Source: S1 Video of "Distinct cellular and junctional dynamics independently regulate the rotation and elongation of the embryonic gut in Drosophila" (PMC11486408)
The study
The authors use live imaging of Drosophila embryos, genetic changes, cultured hindguts treated with an inhibitor, and computer models to study how the epithelial tube of the embryonic hindgut gets its shape, and what its cells and cell junctions do meanwhile.

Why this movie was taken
It is the wild-type reference for the mutant and overexpression movies. A living embryo is filmed from the dorsal side, starting at late stage 12, by laser scanning confocal microscopy at 23-25°C; anterior is at the top. Two markers are expressed in the hindgut epithelium with the Gal4-UAS system: myr-GFP (green, cell membranes) and RedStinger (magenta, nuclei). Single panel, 25 frames, one every 5 min, with a printed clock from 0 to 120 min. Three-dimensional stacks were recorded; how each displayed frame was made from its stack is not stated. No scale bar is visible in the frames shown.

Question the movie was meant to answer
What happens to the shape, position and orientation of the wild-type hindgut tube and its cells over these two hours?

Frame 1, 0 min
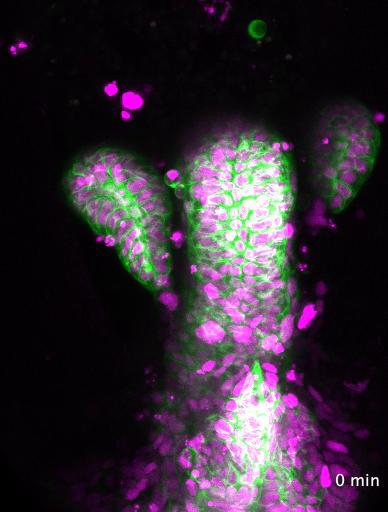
The embryonic hindgut is a single-layered epithelial tube with cell apices facing a narrow lumen and basal sides facing outward, attached to the midgut at its front and ending at the anus. Adherens junctions, rich in E-cadherin, hold the cells together while actomyosin can remodel their contacts. In earlier work, the wild-type tube begins bilaterally symmetric with its front hooked ventrally, then rotates about 90° counterclockwise, seen from the posterior, so that the hook points to the embryo's right. That twist has been linked to left-right-biased (chiral) cell shapes and to cells sliding past the cells behind them, mostly without swapping neighbours and without cell division or death (PMC5997448). Here, myr-GFP outlines the cells and RedStinger marks nuclei, so tube and cell movements can be followed together.

At the start the tube is still straight and almost symmetric: it runs along the midline with a blunt front, which probably dips ventrally out of view. Elongated nuclei lie crosswise in both side walls, and between them runs a narrow strip of small polygonal cells with rounder nuclei and thick membrane lines, probably the dorsal wall seen end-on. The lobes flanking it, also epithelial, are probably Malpighian tubules, and the bright posterior mass is probably the terminal hindgut. Scattered, intensely RedStinger-positive bodies may be dying cells or debris taken up by haemocytes. A single frame cannot show whether the cells are already chiral.

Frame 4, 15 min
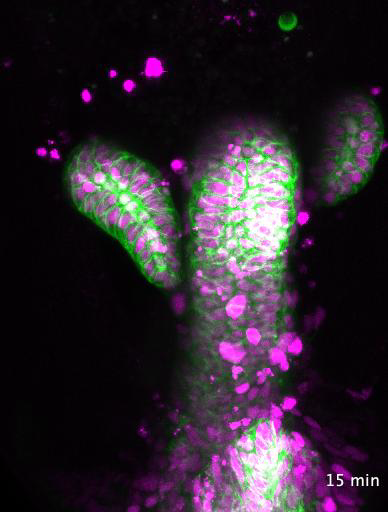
The posterior end of the gut is drawing away from the hindgut's front, slowly at first and faster in the last 5 minutes, while that front stays nearly in place. It retreats by more than half a tube width in all, and more of the tube's shaft is exposed between them. Since the embryo is at late stage 12, this is probably the end of germ-band retraction carrying the terminal hindgut toward the posterior pole, so the tube may be stretched as well as uncovered. A shift in depth could add to the effect.

The hindgut's front has also lost a little symmetry by 15 minutes: its left shoulder slopes back, the right side bulges, and the membrane-rich strip along its dorsal midline tilts toward the right at its front. This fits the beginning of rotation, but a slight roll of the embryo could look similar.

Large RedStinger-positive nuclei over the shaft, possibly amnioserosa, drift rightward and backward more than the tube itself, so they are poor markers of its twist. The epithelial nuclei remain mostly crosswise, with no division evident.

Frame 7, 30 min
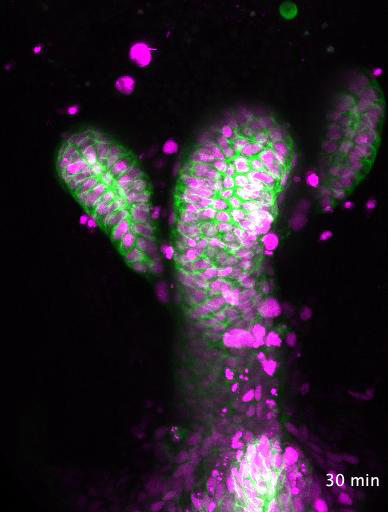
The hindgut is losing its bilateral symmetry: its front now leans toward the embryo's right, its left flank bows outward, and its right flank is drawn in behind the frontal bulge. The asymmetry is clearest in the last 5 minutes. It fits the early phase of the known rotation, in which the ventrally hooked front swings rightward, and because the two flanks change differently, simple drift is a poor explanation.

The strip of small polygonal dorsal-wall cells, now several abreast and clearly outlined, curves with the tube between the crosswise side-wall cells. Rolling of the tube could bring more of these cells into view, but so could a change in depth, since more of the shaft also sharpens abruptly by 30 minutes. Some shaft nuclei and membranes lie obliquely, which may reflect shear between cells, but individual cells cannot be followed well enough in this view to show sliding.

The terminal hindgut retreats mainly in the first 5 minutes and then holds still for the last 10, so its retraction has paused or ended while the bend continues.

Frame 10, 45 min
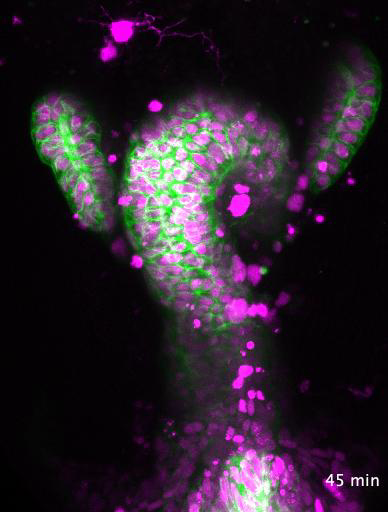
The hindgut is now twisting into its right-facing hook. By 35 minutes its right flank indents, by 40 a dimmer distal limb emerges beyond the bend, and by 45 that limb curls back along the embryo's right side. The limb probably dims because it still runs deep, so the ventral hook has swung rightward but the turn is likely incomplete. This strongly supports rotation over embryo roll: the anterior shaft bows left by about half a tube width while its posterior base hardly shifts sideways, and the left tubule is carried leftward too.

The epithelium stays continuous around the bend, with nuclei along the inner curve fanned perpendicular to the basal edge. In earlier work, chiral cell sliding generated the twist. Here it would be expected to carry the original right wall dorsally, but cells cannot be traced well enough to confirm that, and no division is evident.

Ahead of the gut, a RedStinger-filled round cell puts out a thin process, seen first at 35 minutes and nearly a tube width long within one interval, and by 45 it carries branches on several sides. Such fast, radiating protrusion fits a haemocyte at least as well as a neuron. It is separate from gut rotation.

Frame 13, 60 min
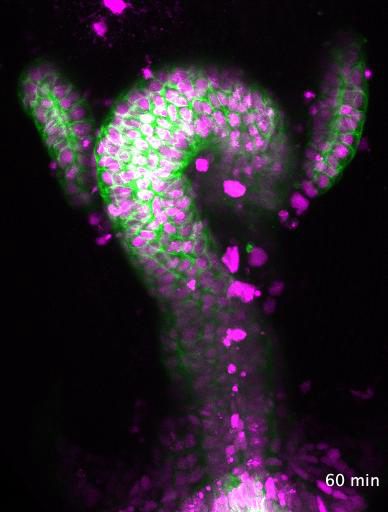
The hindgut's hook keeps swinging toward the embryo's right while the gut lengthens at both ends. Its front advances by about a third of a tube width, and the terminal hindgut, which had paused, withdraws posteriorly again by about a quarter of one. A dim patch of tissue beside the shaft stays in place, so this is not embryo drift, although some of the withdrawal could be the end dipping deeper. Both tubules' fronts also advance, but less.

The distal limb, a dim haze at 45 minutes, shows individual nuclei and membranes around its shoulder by 60, though its tip still fades into depth, so it is probably rising dorsally. A focus change could contribute, but the left tubule's posterior end dims meanwhile, so a uniform shift is unlikely. The shaft bows farther left, tightening the inner bend and displacing the left tubule. The change is gradual, fitting progressive remodelling rather than a sudden buckle.

Polygonal cell outlines now sweep around the bend in an unbroken sheet, and crosswise cells still line the outer flank. This fits wall cells turning with the tube, perhaps through chiral sliding, which cannot be traced here. No division is evident.

The branching cell's long process is gone by 55 minutes, leaving specks around its body, which weakens the neuron reading further.

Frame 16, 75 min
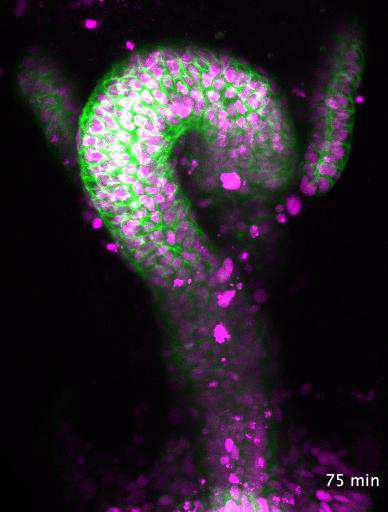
The hindgut keeps opening its right-facing hook and keeps lengthening: the shaft bows farther left, the front arches forward, and the terminal hindgut slips farther posteriorly toward the edge of view, while the base of the shaft hardly shifts sideways. The leftward bowing happens mostly in the first 10 minutes and nearly stops in the last 5, while the distal limb keeps coming into view. Its cells now resolve well past the shoulder, so that limb is probably still rising dorsally. The left tubule dims over the same period, so an overall shift toward deeper tissue cannot explain both, although tilt could contribute.

Crosswise cells remain plentiful along the outer flank. A thicker myr-GFP rim lies outside their nuclei, and another lines the inner curve. These are probably basal membranes, seen better because of rotation or depth. The sheet stays continuous, with no evident division, which fits remodelling by cell sliding and some intercalation, though neither is traceable here.

A RedStinger-positive body meets the inner bend by 70 minutes, probably a separate cell or debris.

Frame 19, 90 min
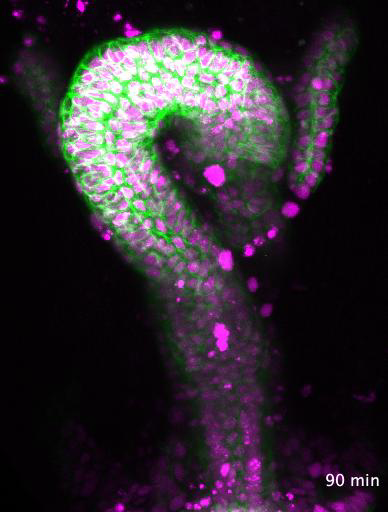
The hindgut is still remodelling its hook. The pause in leftward bowing I noted at 75 minutes was temporary, because the outer flank moves left again between 80 and 90 minutes, by about a sixth of a tube width, and the front arches forward with it. The base of the shaft hardly shifts sideways, but the terminal hindgut leaves view posteriorly by about 85 minutes, so the gut is probably still lengthening at both ends. The right tubule's posterior end does not advance, so the hook's forward movement belongs largely to the hindgut. The tubule and distal limb do drift left, however, so part of the sideways motion is shared.

The distal limb now ends at a sharp step in myr-GFP, first seen at about 80 to 85 minutes. Beyond it lies dimmer tissue with its own nuclei and cell outlines, so the bright epithelium may stop there at a tissue boundary, perhaps near the midgut, rather than simply sinking out of focus.

Tall, crosswise cells on the outer flank extend from a thick basal rim to a myr-GFP-rich line along the curved tube, perhaps apices beside the lumen. Cells fan around the inner bend without a visible break or division, fitting continued rearrangement, though sliding remains unproven. The right tubule likewise shows cells flanking a membrane-rich midline, strengthening its identification.

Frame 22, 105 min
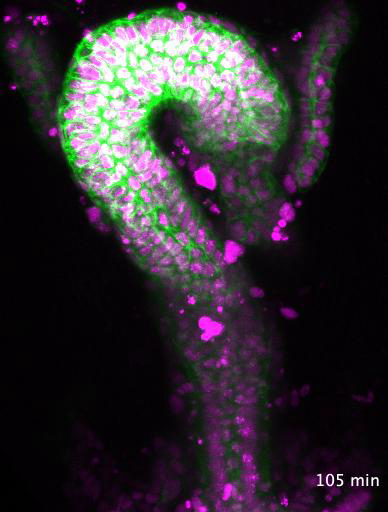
The hindgut's hook now arches mainly forward and hardly leftward. Its front advances steadily through all three 5-minute steps while the left flank and the limb's outer edge shift little sideways, so the bowing has largely stopped while the lengthening that accompanied it goes on. The right tubule's posterior tip also moves forward, but less, and a tissue patch beside the shaft stays put, so drift is not the explanation. Since the visible posterior shaft stays nearly fixed, the tube between may be elongating, probably by cell rearrangement; no division is evident.

The tissue beyond the step on the distal limb becomes clearer, with separated nuclei and faint outlines. The step travels forward with the hook, keeping its distance from the inner bend, which fits a tissue boundary carried with the tube better than a limit of focal depth, although depth may still contribute. That dimmer tissue may therefore not be hindgut.

The large RedStinger-positive body inside the hook goes from rounded to elongated to angular, and smaller bodies near the right tubule's tip regroup. This fits haemocytes carrying labelled debris better than inert fragments.

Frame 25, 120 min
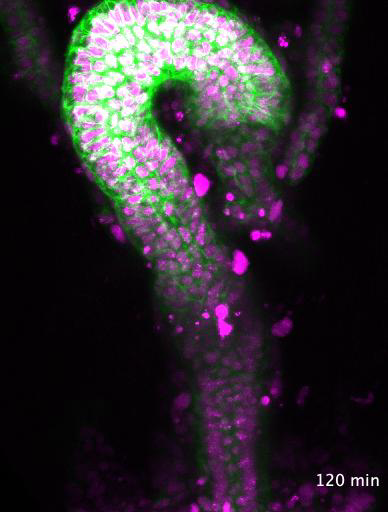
The hindgut's hook continues to advance steadily, and its left flank now draws back toward the midline by about an eighth of a tube width while the outer limb barely moves sideways, so the loop narrows slightly and the shaft straightens. The leftward bowing has therefore ended and partly reversed. The front arch leaves view by 120 minutes, but the inner bend and the step in label on the distal limb still track the advance. The right tubule's posterior tip moves forward much less, so shared drift is again insufficient.

The exposed shaft also looks slimmer, by about a tenth. With no evident division, this fits convergent extension: cells intercalate, narrowing and lengthening the tube, as reported for the hindgut while it rotates (PMC5997448). Depth may contribute to the slimming, because different dorsal-wall cells come into focus along the shaft, and the exchanges themselves remain untraceable.

A RedStinger-positive body beside the shaft reaches the debris near the limb by 115 minutes, then lies apart again at 120, strengthening the haemocyte reading.

Over two hours, a nearly symmetric tube has become a right-facing hook through rightward rotation and bowing, lengthening from about 30 minutes onward. In earlier work rotation is complete by about this time, but the hook is still advancing, so this is not an endpoint for its elongation.

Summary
The embryonic hindgut is a one-layered epithelial tube whose cells can rearrange while remaining joined by junctions. In earlier work, chiral cell shapes and cell sliding, mostly without neighbour exchange, rotated its ventrally pointing front toward the embryo's right, while a smaller amount of intercalation lengthened it (PMC5997448). At 0 min this tube is nearly straight and symmetric. By 15 min the terminal hindgut has moved posteriorly, probably finishing germ-band retraction, and the front begins to tilt. By 30 min the front leans right and the left flank bows. Between 35 and 45 min the right flank indents and a distal limb appears, curling along the embryo's right side. From 45 to 90 min the shaft bows left in uneven steps while the limb comes into view, probably rising dorsally. Meanwhile the gut lengthens: the front advances and, after a pause, the terminal hindgut withdraws again until it leaves view by about 85 min. From 90 to 120 min the hook moves mainly forward, the exposed shaft slims, and the left flank finally draws back toward the midline. Rotation and lengthening therefore overlap. The epithelium stays continuous with no evident division, so sliding and cell rearrangement are the likely mechanisms, although neither was resolved here.

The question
The movie answers the question clearly for the tube and only partly for its cells. The wild-type hindgut turns from a midline tube into a right-facing hook: compare 0, 30 and 45–60 min. It then opens and advances through 90 and 120 min, still lengthening at the end. A stationary tissue patch beside the shaft and the differing flanks argue against embryo roll or drift. Cells form an unbroken sheet around the bend, fan along its inner side and stand crosswise on its outer flank (90–120 min). Sliding cannot be read from this view, but the paper's wild-type nuclear-tracking movie, at the same 5-min interval, shows three dorsal columns keeping their cells while their fronts lean left by about 12–20° in an hour and the columns lengthen by about 19–33%. In its E-cadherin-mutant counterpart the columns lengthen similarly but the tilt only fluctuates, and the mutant tube stays nearly straight, so lengthening alone does not make the hook. Some of the wild-type tilt may be bending of the whole tube, and cell chirality is not measured here.

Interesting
First, the hindgut's inner bend acquires a thick myr-GFP rim by 60–75 min, which persists to 120. It could mean crowded or folded basal membrane under compression, though a steep wall seen edge-on is possible. Confidence is low to moderate. Optical cross-sections with basement-membrane and myosin markers, plus laser cuts, would test this.

Second, labelling drops sharply on the distal limb at a step that appears by 80–85 min and moves forward in register with the inner bend to 120. It may mark a boundary near the midgut, whose attachment could constrain the tip. Confidence is moderate that the step belongs to tissue, low about its identity. Midgut and hindgut markers, then severing the attachment, would test it.

Third, RedStinger-positive bodies inside the hook change shape and regroup (90–120 min), suggesting haemocytes carrying labelled debris. Confidence is moderate. A haemocyte reporter with a caspase sensor would identify them, and haemocyte ablation would show whether hook formation needs them.

